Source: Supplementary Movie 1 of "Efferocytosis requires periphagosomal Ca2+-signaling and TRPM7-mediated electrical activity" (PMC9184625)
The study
The authors ask how mouse bone-marrow-derived macrophages take up and digest apoptotic cells (efferocytosis), and test the part played by calcium signals and by ion channels, using flow cytometry, chelators, an siRNA screen, electrophysiology and live imaging.

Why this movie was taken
It belongs to the first, basic description. Macrophages pump out small-molecule calcium dyes, so the authors used macrophages from mice expressing the calcium sensor GCaMP6s in myeloid cells, with no channel gene deleted. The cargo is human Jurkat cells made apoptotic with UV and stained with CypHer5E, a dye that brightens as pH falls. Three stacked panels show the same field: top, GCaMP6s in a Fire colour scale (brighter, hotter colours mean more calcium); middle, CypHer5E in grey; bottom, brightfield. Wide-field microscopy, about 37 °C, one frame every 7 s; the printed clock (min:sec) runs from 00:00 to 29:10. Scale bar 10 µm.

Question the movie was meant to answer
Does cytosolic calcium in a macrophage change while it deals with an apoptotic cell, and how does any change relate in time to the acidity of the cargo?

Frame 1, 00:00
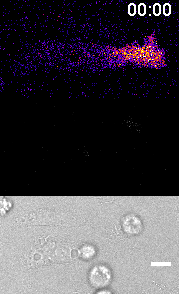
Efferocytosis pairs a phagocyte with dying prey: a macrophage recognises "eat-me" signals such as exposed phosphatidylserine, wraps actin-driven membrane around the corpse, seals it into a phagosome, and then acidifies that compartment with proton pumps and lysosomal fusion. Calcium can enter the cytosol through plasma-membrane channels or leave internal stores, and could act at any of these steps. Here GCaMP6s reports the macrophage's cytosolic calcium, while CypHer5E reports cargo acidity, so the experiment can order the two in time.

At the start, the cargo is not strongly acidified: only faint CypHer5E signal coincides with two of the round, refractile cells, probably apoptotic Jurkats. The smaller of these lies against the GCaMP6s-expressing, flattened, vacuole-rich region; the other borders the brighter region. Contact is therefore plausible, but brightfield cannot show whether either has been engulfed.

GCaMP6s is already uneven, weak over the vacuolated body and much stronger toward the opposite, fan-like end, which looks thin in brightfield. This may be locally raised calcium in one elongated macrophage, but sensor amount, cell thickness or a second, overlapping macrophage could also explain it. A single-wavelength sensor gives no absolute calcium level, so changes from this starting pattern will be the real test.

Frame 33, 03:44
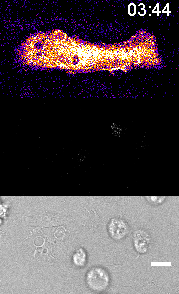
The macrophage is producing repeated cytosolic calcium transients, most of them led by the fan. GCaMP6s there is gone by 00:07, returns at 00:35 and is followed by the body at 00:42. The fan leads again at 01:38, one frame before the whole cell lights at 01:45, and the signal clears by 02:13. Rises at 02:55 and 03:09 stay in the fan and waist, then a weak fan signal at 03:37 precedes the surge that fills the cell at 03:44. Each fan signal can therefore stall or spread within about 7 s. Such cycles generally reflect channel entry or store release followed by pump clearance; this movie cannot say which.

The starting gradient was therefore mostly changing calcium, and the continuous lit outline favours one elongated macrophage. All fluorescence is unusually dim from 00:07 to 00:28, so early baselines cannot be compared. A strip beside this cell flashes at 02:34 and 03:02, probably a neighbouring macrophage.

Dark gaps are probably vacuoles excluding the sensor; one matches a ring in brightfield, while another lies beside the small corpse. Another probable Jurkat reaches the fan by 01:52, but calcium activity predates it. CypHer5E stays faint, with slight brightening in one corpse, so these transients precede any strong acidification.

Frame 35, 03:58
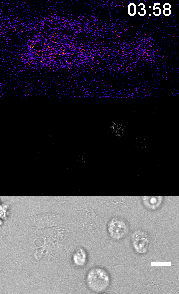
The macrophage is ending its calcium transient: within 14 s the GCaMP6s signal drops from whole-cell brightness to slightly above background. Clearance is uneven. By 03:51 the narrow waist, among the brightest regions at 03:44, has dimmed most while the fan stays brightest; by 03:58 the fan has fallen too, leaving weak signal mostly over the vacuolated body. Calcium therefore does not simply retreat along the path it spread. The fan may keep a source active slightly longer, but thickness and sensor amount also shape these differences.

Such decay generally follows closure of the source, with SERCA refilling the ER and plasma-membrane pumps or exchangers exporting calcium. Bleaching is unlikely, because the signal recovered after earlier collapses.

Near the persistent vacuole, one ring loses its shape in brightfield, probably through membrane remodelling or a focus change. CypHer5E varies only within flicker, so this fall has no matching acidity change, and uptake remains unproven.

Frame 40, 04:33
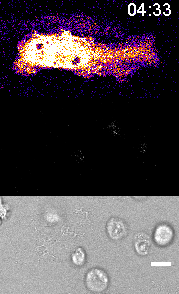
The macrophage fires another calcium transient after about 28 s of near-baseline signal: GCaMP6s is low at 04:26 and saturates over the vacuolated body by 04:33. A rise within one 7 s step suggests regenerative release or abrupt channel opening, although the movie cannot identify the source. This time the body far outshines the fan, so the fan is not a fixed starting point; the initiation site may vary, or the spread was too fast to catch.

Two GCaMP6s-free holes reappear. One marks the ring-shaped vacuole, which persists although its brightfield outline has faded, probably through focus. The other overlaps the small corpse rather than merely lying beside it, as noted earlier, which fits a phagosome or a cup indenting the cytosol. CypHer5E there stays faint, so calcium cycling still precedes strong acidification.

A dim strip beside the macrophage brightens slightly around 04:19, before this transient, probably a neighbouring macrophage signalling independently. Newly arriving round cells are not clearly the trigger.

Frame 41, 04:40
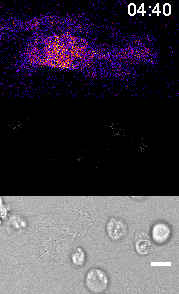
The macrophage is already clearing its calcium: a whole-body transient that was absent at 04:26 peaked by 04:33 and has largely collapsed by 04:40, so the spike lasts only seconds. Saturation at the peak means the true fall is larger than it looks. GCaMP6s lingers in the central body, while the fan and outer margins are near baseline. This weakens the earlier idea that the fan sustains a source longer; residual calcium probably follows where the rise was strongest, or the cell is thickest. The source has probably shut off, letting pumps and exchangers dominate.

Both GCaMP6s-free holes remain faintly visible, including the one over the small corpse, supporting stable structures, though engulfment remains unproven. The neighbouring strip brightens toward its far end as the main cell dims, suggesting independent calcium activity.

A loose round cell, probably drifting through, now carries faint CypHer5E signal near that strip. Such weak signal may therefore be the dye's baseline in un-engulfed corpses; no cargo clearly acidifies.

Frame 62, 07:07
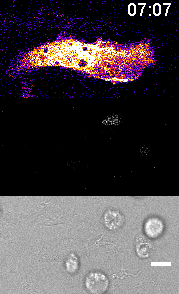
The macrophage keeps firing calcium transients at intervals of roughly 30–50 s, several of them starting in the fan. GCaMP6s is highest in the fan and waist at 05:08, in the body at 05:15 and in both at 05:22. The fan lights again at 05:57, one frame before the whole cell at 06:04, and weakly at 06:25 before the body saturates at 06:32. At 07:07 the cell floods again without a fan signal in the preceding frame, so the fan is a frequent starting site, not the only one. Repeated spread from one end fits regenerative release or channel opening triggered there.

The neighbouring macrophage lights at 05:08, 06:11 and 06:53–07:00, the last just before the 07:07 surge, so its timing relative to this cell varies.

The cell has also reshaped: its waist has filled out, and a bright ridge along the fan's margin matches a ruffle in brightfield. That ridge stays faintly visible between surges, so thicker, sensor-rich cytoplasm probably explains much of it. The ruffle may be probing the adjacent unlabelled round cell.

One corpse brightens slowly in CypHer5E from about 05:08, through both spikes and gaps. It lies just outside the lit margin, so engulfment is unsupported; mild acidification or focus could explain it. The small corpse has separated from the GCaMP6s-free holes, which are too small to hold it; they are probably vacuoles.

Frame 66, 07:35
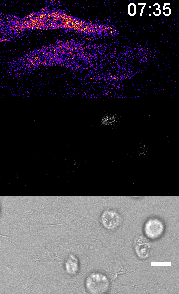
The macrophage ends a longer transient just as a neighbouring macrophage begins its own. In the first cell, the fan dims progressively from 07:07, but the body dips at 07:14, brightens again by 07:21 and approaches baseline by 07:35. This differs from the earlier spike of only seconds: a second pulse of entry or release in the body probably delays clearance. The ruffle's ridge dims too, so its brightness reflected calcium as well as thickness, while the ruffle shortens and remodels in brightfield.

The neighbour, barely above background at 07:28, lights along its length by 07:35. A paracrine signal such as ATP could link the cells, but independent firing is equally possible.

The brighter CypHer5E corpse overlaps the neighbour's tapered tip. Earlier notes judged it only against the first macrophage; the second may be handling it, though engulfment is unproven. CypHer5E shows no sustained rise, so neither event accompanies detectable cargo acidification.

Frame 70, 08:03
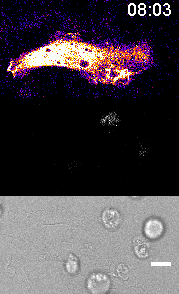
The macrophage starts another cell-wide calcium transient, now building over two steps instead of one. GCaMP6s stays near baseline through 07:49, rises across the cell at 07:56 with the body ahead of the fan, and saturates the body by 08:03. The faster spike at 04:33 was also body-led, so channels or stores there may be the stronger source, although thickness exaggerates the difference.

The neighbour's pulse is gone by 07:42, and a process at the field's edge, probably another cell's, flares at 07:49. The middle macrophage fires after both flanking signals, which argues against a simple wave sweeping from cell to cell; a diffusing cue or independent firing remains possible.

The fan's ruffle curls into a loop in brightfield, matched by a bright GCaMP6s ridge. It is probably a circular ruffle or macropinocytic cup, and no corpse is visible inside. Its remodelling began before this surge, so the surge did not start it. CypHer5E shows only flicker, so this transient again lacks detectable cargo acidification.

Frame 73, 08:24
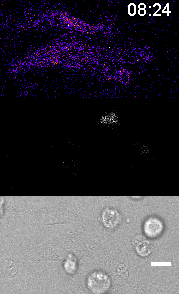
The macrophage clears another calcium transient, holding a high level before letting go. GCaMP6s still saturates much of the body at 08:10, falls to intermediate brightness across the cell at 08:17 and nears baseline by 08:24. It stays raised for roughly 20 s, unlike the 04:33 spike, so entry or release probably continued briefly before pumps and exchangers won. Saturation hides the exact start of the fall. Body and fan decline together, as expected if clearance works cell-wide.

The neighbouring macrophage brightens again at 08:24 as this one goes quiet, much as it did at 07:35. Yet it also fired at 06:53–07:00, just before the 07:07 surge, so the order between the two cells is not fixed. A released cue such as ATP remains possible, but independent firing explains the timing as well.

The fan's looped ruffle opens, then shrinks in brightfield, while a small ruffle becomes clearer at the opposite tip; the membrane keeps remodelling as calcium falls. CypHer5E stays steady in the corpse near the neighbour's tip, so this transient again has no matching acidification.

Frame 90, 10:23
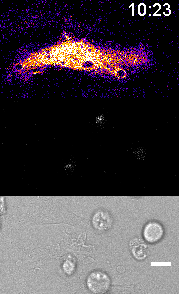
The macrophage fires three calcium events that differ in origin, spread and duration. At 08:52 GCaMP6s rises in the tip opposite the fan, reaches about mid-body and fades without crossing the cell. From 09:20 signal builds in the body over three frames to a strong peak at 09:34, then collapses to near baseline by 09:41. At 10:09 the whole cell lights, fan included; it dips at 10:16 and surges again at 10:23. Release or entry can therefore stall, build gradually or repeat before clearance finishes. Another cell's process near the tip flares at 08:45, one frame before the tip-led event, but a link is only a guess. The neighbour brightens at 09:13, before the second event, and again at 10:16, within the third, so no simple relay fits.

Membrane remodelling has probably produced macropinosomes. The fan's looped ruffle has given way to a smooth brightfield ring that excludes GCaMP6s, and a similar ring sits near the other, formerly ruffling tip. These probably hold swallowed fluid; neither contains a visible corpse, and closure itself was not resolved. New branching ruffles grow over the body from 09:20, as the second event begins, so these frames cannot separate ruffling from calcium. In human macrophages, buffering cytosolic calcium did not stop constitutive macropinocytosis (PMC4823870).

CypHer5E in the brightest corpse had strengthened until about 08:10, then shrinks and weakens as it drifts a few micrometres; focus or bleaching may contribute, but nothing suggests acidification.

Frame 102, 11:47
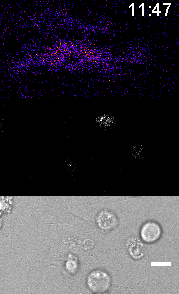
The macrophage now shows a clear calcium wave. The 10:23 surge is cleared by 10:37, and GCaMP6s stays low until 11:19, when it lights the tip opposite the fan up to a sharp front in mid-body. One frame later, at 11:26, the signal peaks and spans the cell, weakest in the fan; it is fading by 11:33 and near baseline by 11:47. The front therefore covers the remaining 40 µm or so within 7 s, at least about 5 µm/s. A front crossing a cell like this suggests regenerative release, each patch triggering the next, perhaps through IP3 receptors. Local channel entry could still start it. The 08:52 event began at this same tip but stalled, so starting a signal does not guarantee that it spreads.

The neighbour fires first, at 11:05, as it did before the 07:07 surge, whereas at 07:35 it followed. Coupling remains possible, but a fixed one-way relay does not fit.

The branching ruffles condense into loops, and by 11:47 a round ring and smaller vesicles lie over the body, probably new macropinosomes.

CypHer5E in the brightest corpse broadens and strengthens from 10:37, reversing its earlier weakening and beginning before either cell's new transient. This may be mild acidification, but focus or drift could contribute, and uptake is still unproven.

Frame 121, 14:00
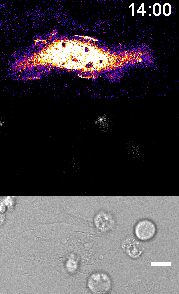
The macrophage keeps firing calcium transients that build differently. GCaMP6s fills most of the cell at 12:29, holds through 12:36 and returns near baseline by 12:50. At 13:18 it rises in one half of the body, at 13:25 it is strong throughout the body, and by 13:32 it is falling. A smaller rise at 13:53 likewise precedes saturation of the body at 14:00. Partial signals here are therefore the beginnings of larger surges, as expected if release starts locally and then recruits the rest. The fan now takes little part. The neighbour brightens at 12:36 and again at 13:32, during or just after this cell's surges, although at 11:05 it fired first.

Macropinocytosis probably continues. A branched ruffle appears by 12:08, before the 12:29 surge, carries GCaMP6s-filled cytoplasm during it, then curls into loops and disappears by 13:39. By 14:00 several small holes exclude GCaMP6s; at least two match brightfield vesicles, and the earlier ring looks smaller, as if shrinking. Thin ridges along both margins suggest new ruffles.

CypHer5E in the brightest corpse has dimmed by 14:00, so its earlier strengthening was probably not progressive acidification. Uptake remains unproven.

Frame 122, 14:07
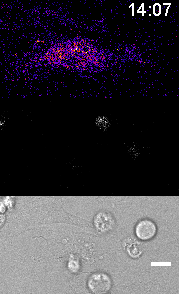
The macrophage is clearing its latest surge quickly: GCaMP6s drops from saturation over the body at 14:00 to a weak signal at 14:07, with the waist and fan almost at baseline. The source of calcium has probably shut off, leaving pumps and exchangers to dominate, as after the brief 04:33 spike. Saturation hides the true size of the fall, and the weak signal left in the body may reflect thicker cytoplasm as much as slower clearance.

The long ridges along the margins fade with the body, so calcium-bound sensor supplied much of their brightness. One small ridge near the tip opposite the fan still stands out and matches a curved line in brightfield, so a ruffle there outlasts the peak. The vacuole-like holes vanish because the surrounding cytosol is now too dim to outline them, so their loss is no evidence of fusion or shrinkage.

CypHer5E in the brightest corpse only flickers, so this fall again has no detectable matching acidification.

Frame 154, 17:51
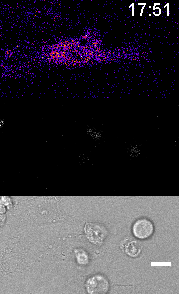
The macrophages are now probably capturing a corpse, and the first macrophage keeps spiking while this happens. GCaMP6s surges through its body at 14:49, 15:38, 16:06, 16:48–16:55 and 17:23, with a weaker rise at 17:37–17:44; the 16:06 surge saturates part of the body. Early capture therefore coincides with continued brief calcium spikes rather than calcium silence, although similar spikes long before capture argue against the corpse being their trigger.

The brightest CypHer5E corpse stays round until about 15:59, when a process that seems to belong to the neighbouring macrophage lights up against it. That patch is back to low signal by 16:20, so it was mainly a local calcium transient and not just thick membrane. At 16:06 the first macrophage's own short protrusion lights with its body, while the patch is already dimming, as expected of two separate cells. By 16:34 rough, ruffled membrane lies against the corpse in brightfield, and from 17:23 to 17:44 a stalk continuous with the first macrophage's body reaches the corpse. By 17:51 the corpse has turned angular and shifted 6–7 µm toward that body. Actin-driven membrane of the first macrophage is probably pulling it, but the neighbour may help, and sealing is not shown.

CypHer5E falls steeply from 16:55 to 17:51 while the corpse near the fan stays steady, so a general focus change is unlikely; tilting or lifting of the gripped corpse may explain it. Contact has brought no detectable acidification.

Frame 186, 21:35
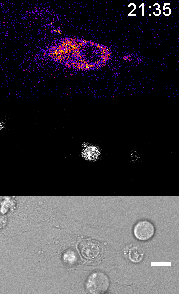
The macrophage has now probably swallowed the corpse and begun acidifying it. From 17:51 to 21:35 the corpse moves about 10 µm into the cell body. GCaMP6s-filled cytoplasm already surrounds much of it by 19:08, and by about 20:00–20:25 it leaves a corpse-sized dark hole with a bright rim, as expected of a large phagosome. This settles the earlier doubt: the first macrophage holds the corpse.

CypHer5E in this corpse recovers from its 17:51 dip, regaining its earlier level at about 19:08–19:22, and only from about 19:30 rises clearly beyond it, then steadily to 21:35. The corpse near the fan stays faint, so a general focus change is unlikely. A V-ATPase is probably pumping in protons, helped by endosome or lysosome fusion. That implies a sealed compartment, though closure itself is not resolved.

Calcium spiking pauses from about 17:51 to 19:29, the longest quiet period so far, while the corpse is drawn in. A single spike at 19:36 then lights the tail and rear of the body about fivefold but hardly the far rim around the corpse, and is gone by 19:43. Calcium rises again from 21:21 to a peak at 21:28, followed by a moderately raised level. The spike falls close to the first clear CypHer5E gain, but one coincidence cannot show that it caused acidification. The fan and opposite tail retract by 21:35, so thicker cytoplasm may add to the later signal.

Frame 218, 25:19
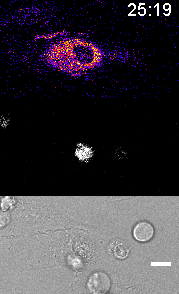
The macrophage is now holding and acidifying its corpse while cytosolic calcium stays moderately raised. CypHer5E remains strong, level for about three minutes, and begins to look denser from about 25:00, although saturation and flicker hide how much pH still falls. The GCaMP6s-free hole is about 10 µm across and only slightly smaller by 25:19, fitting a phagosome beginning to tighten around its cargo, perhaps as fluid leaves; digestion itself is not shown.

Apart from a small bump at 22:17, GCaMP6s shows no spike; it is lowest at about 22:45–23:27, then climbs gently, most strongly in the rim around the phagosome, and stays raised to 25:19. At one frame every 7 s the earlier whole-cell surges, some of which lasted only one or two frames, are clearly absent, so the style of signalling has changed. The cell's outline changes little, so some of this rise is probably calcium, although cytoplasm squeezed around the corpse would also thicken the rim.

The macrophage also keeps remodelling: a thin ruffle extends alongside it, possibly from the neighbour. The faint corpse near the fan shifts about 7 µm inward while a nearby round cell barely moves, so the retracting fan is probably pulling it. Its CypHer5E stays faint. A second CypHer5E-positive object slides into view beside the neighbour, but it is no brighter than the main corpse was before uptake, so strong acidification is seen only in the enclosed corpse.

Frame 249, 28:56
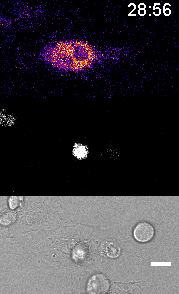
The macrophage builds a slow calcium elevation while the corpse is already acidic. GCaMP6s climbs from about 25:26, peaks at 27:25–27:32 at nearly twice its 25:19 level, drops by about a fifth within 14 s, partly recovers around 28:00–28:21, then falls across the body by 28:56. Unlike the early spikes, this takes minutes, and no surge of seconds interrupts it. The cell's outline changes little, so thickness alone cannot explain the rise and fall. Its source is unknown; entry channels, ER and lysosomes are all candidates.

The phagosome contracts: its GCaMP6s-free hole narrows from about 10 to 8 µm, mostly by 26:36, and CypHer5E becomes more compact as its core brightens to saturation between about 25:00 and 26:15. Contraction concentrates the dye, while fluid loss, early digestion or further acidification could also contribute. This change overlaps the calcium climb, which shows only that they occur together. CypHer5E shows no dimming as calcium falls, although saturation would hide a small loss, so maintained acidity does not visibly track calcium moment by moment.

The faint corpse near the retracted fan moves about 4 µm further inward, probably pulled along, without brightening. The refractile body that shifts over the phagosome is the small corpse that has lain against this macrophage since the start; whether it is inside the cell is unclear.

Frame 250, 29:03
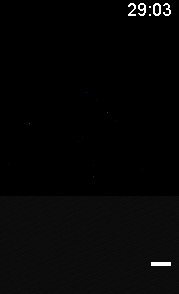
The macrophage's state cannot be read at 29:03. GCaMP6s, CypHer5E and brightfield all vanish in one 7 s step, even in the neighbouring round cells and the cell-free background, leaving only faint striping that looks like camera noise. Light probably stopped reaching the camera, so this is neither calcium clearance nor loss of phagosome acidity. No cellular event would darken brightfield across the whole field.

The last usable evidence is therefore 28:56: the macrophage still held its compact, CypHer5E-bright corpse in a GCaMP6s-free phagosome, while cytosolic calcium was falling but not yet at baseline. Whether that fall continued, or another transient followed, is unknown.

Over the readable movie, this cell fired calcium spikes before and during capture, paused as the corpse was drawn in, fired again at 19:36 as cargo CypHer5E began its clear rise, and later raised calcium more slowly around the acidic corpse. That is an order in time for one cell, not proof that either change causes the other.

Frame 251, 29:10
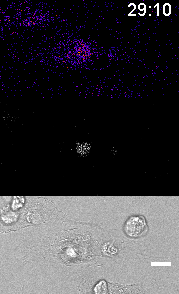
The macrophage still holds its acidified corpse, which supports reading the blank at 29:03 as an imaging dropout and not a cellular event. When signal returns at 29:10, CypHer5E is again brightest in one compact patch, roughly 6–7 µm across, inside the cell body, while the corpse beside the retracted fan and an object at the field's edge are faint. Acidity is therefore still specific to the enclosed cargo, as expected if V-ATPase activity maintains it.

The view itself has changed: a smooth round cell now looks rough and lobed, another shows a much smaller profile, brightfield is brighter and both fluorescent signals are far weaker. A new focal plane is likely, or more time has passed than the clock suggests. Neither calcium nor pH can therefore be compared with 28:56, and whether the calcium fall continued remains open. GCaMP6s now peaks over the corpse, without the earlier dark hole; cytosol above or below the phagosome could hide it in this plane, and the compact CypHer5E gives no sign of rupture.

The refractile body, probably the small corpse, lies about 6 µm from the CypHer5E centre, so it is separate from the acidic cargo.

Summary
Efferocytosis requires a macrophage to capture a dying cell, enclose it in a phagosome and acidify that compartment, usually by V-ATPase pumping and lysosome fusion. Here the main macrophage fired about two dozen GCaMP6s peaks from the start to 17:23, on average some 40–45 s apart. Many early ones began in the fan, and some filled the cell within one 7 s step. At 11:19–11:26 a front crossed it at 5 µm/s or faster, fitting regenerative release, although the calcium source is unknown. Meanwhile its margins ruffled and probably formed macropinosomes.

From about 15:59, GCaMP6s-positive membrane reached the brightest CypHer5E corpse, perhaps first from a neighbouring macrophage. Spikes continued during this contact (16:06, 16:48, 17:23). The corpse shifted by 17:51, and spiking paused until 19:29 as it was drawn in. It occupied a corpse-sized, GCaMP6s-free hole by about 20:00–20:25. CypHer5E rose beyond its pre-capture level from about 19:30, next to a single spike at 19:36, and stayed high as the phagosome contracted. After a transient at 21:28 calcium stayed moderately raised, climbed slowly to a peak near 27:30 and was falling at 28:56. After an imaging dropout at 29:03, strong CypHer5E was still confined to the corpse at 29:10, although the view had changed.

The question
The movie answers partly. Cytosolic calcium clearly changes: whole-cell surges return to near baseline for many minutes while cargo CypHer5E stays weak, so they are not a response to acid cargo. They also precede capture, so capture does not explain them. Clear acidification begins at about 19:30, after a pause of some 100 s in spiking and close to the 19:36 spike, which hardly reached the far rim around the corpse. A minutes-long elevation then develops around an already acidic corpse.

So calcium activity comes before, near and after the onset of acidification, without a matching moment-by-moment change. The exact onset is blurred because CypHer5E first dipped during capture and then recovered. The display saturates, cell rounding may add to the later GCaMP6s signal, and closure is unresolved. One cell without a no-cargo control or perturbation cannot show causality.

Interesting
First, calcium signalling changes style: brief spikes run before and through capture, pause as the corpse is drawn in, then after two isolated transients give way to a slow elevation around the phagosome. Engulfment may redirect entry or release, or the cell may simply have been changing with time. I am fairly sure of the pattern, less of its cause. Ratiometric imaging, with and without cargo, plus store depletion or external-calcium removal, would test this.

Second, the ruffles curl into rings that exclude GCaMP6s (07:07–10:23), probably macropinosomes. With spikes so frequent, this movie cannot tell whether ruffling depends on them. In human macrophages, constitutive macropinocytosis needs external calcium but survives buffering of cytosolic calcium (PMC4823870), so the two may run independently here. My confidence is moderate; fluorescent dextran and an actin reporter, with calcium chelation, would test it.

Third, nearness does not ensure acidification. A small corpse stays beside or over the macrophage for most of the movie, and another moves inward with the retracting fan, without either showing the clear CypHer5E rise of the enclosed corpse. They may lack eat-me signals or good staining, or uptake may be sequential. I am confident of the difference, not the reason. Annexin V, a pH-insensitive cargo dye and three-dimensional imaging would help.

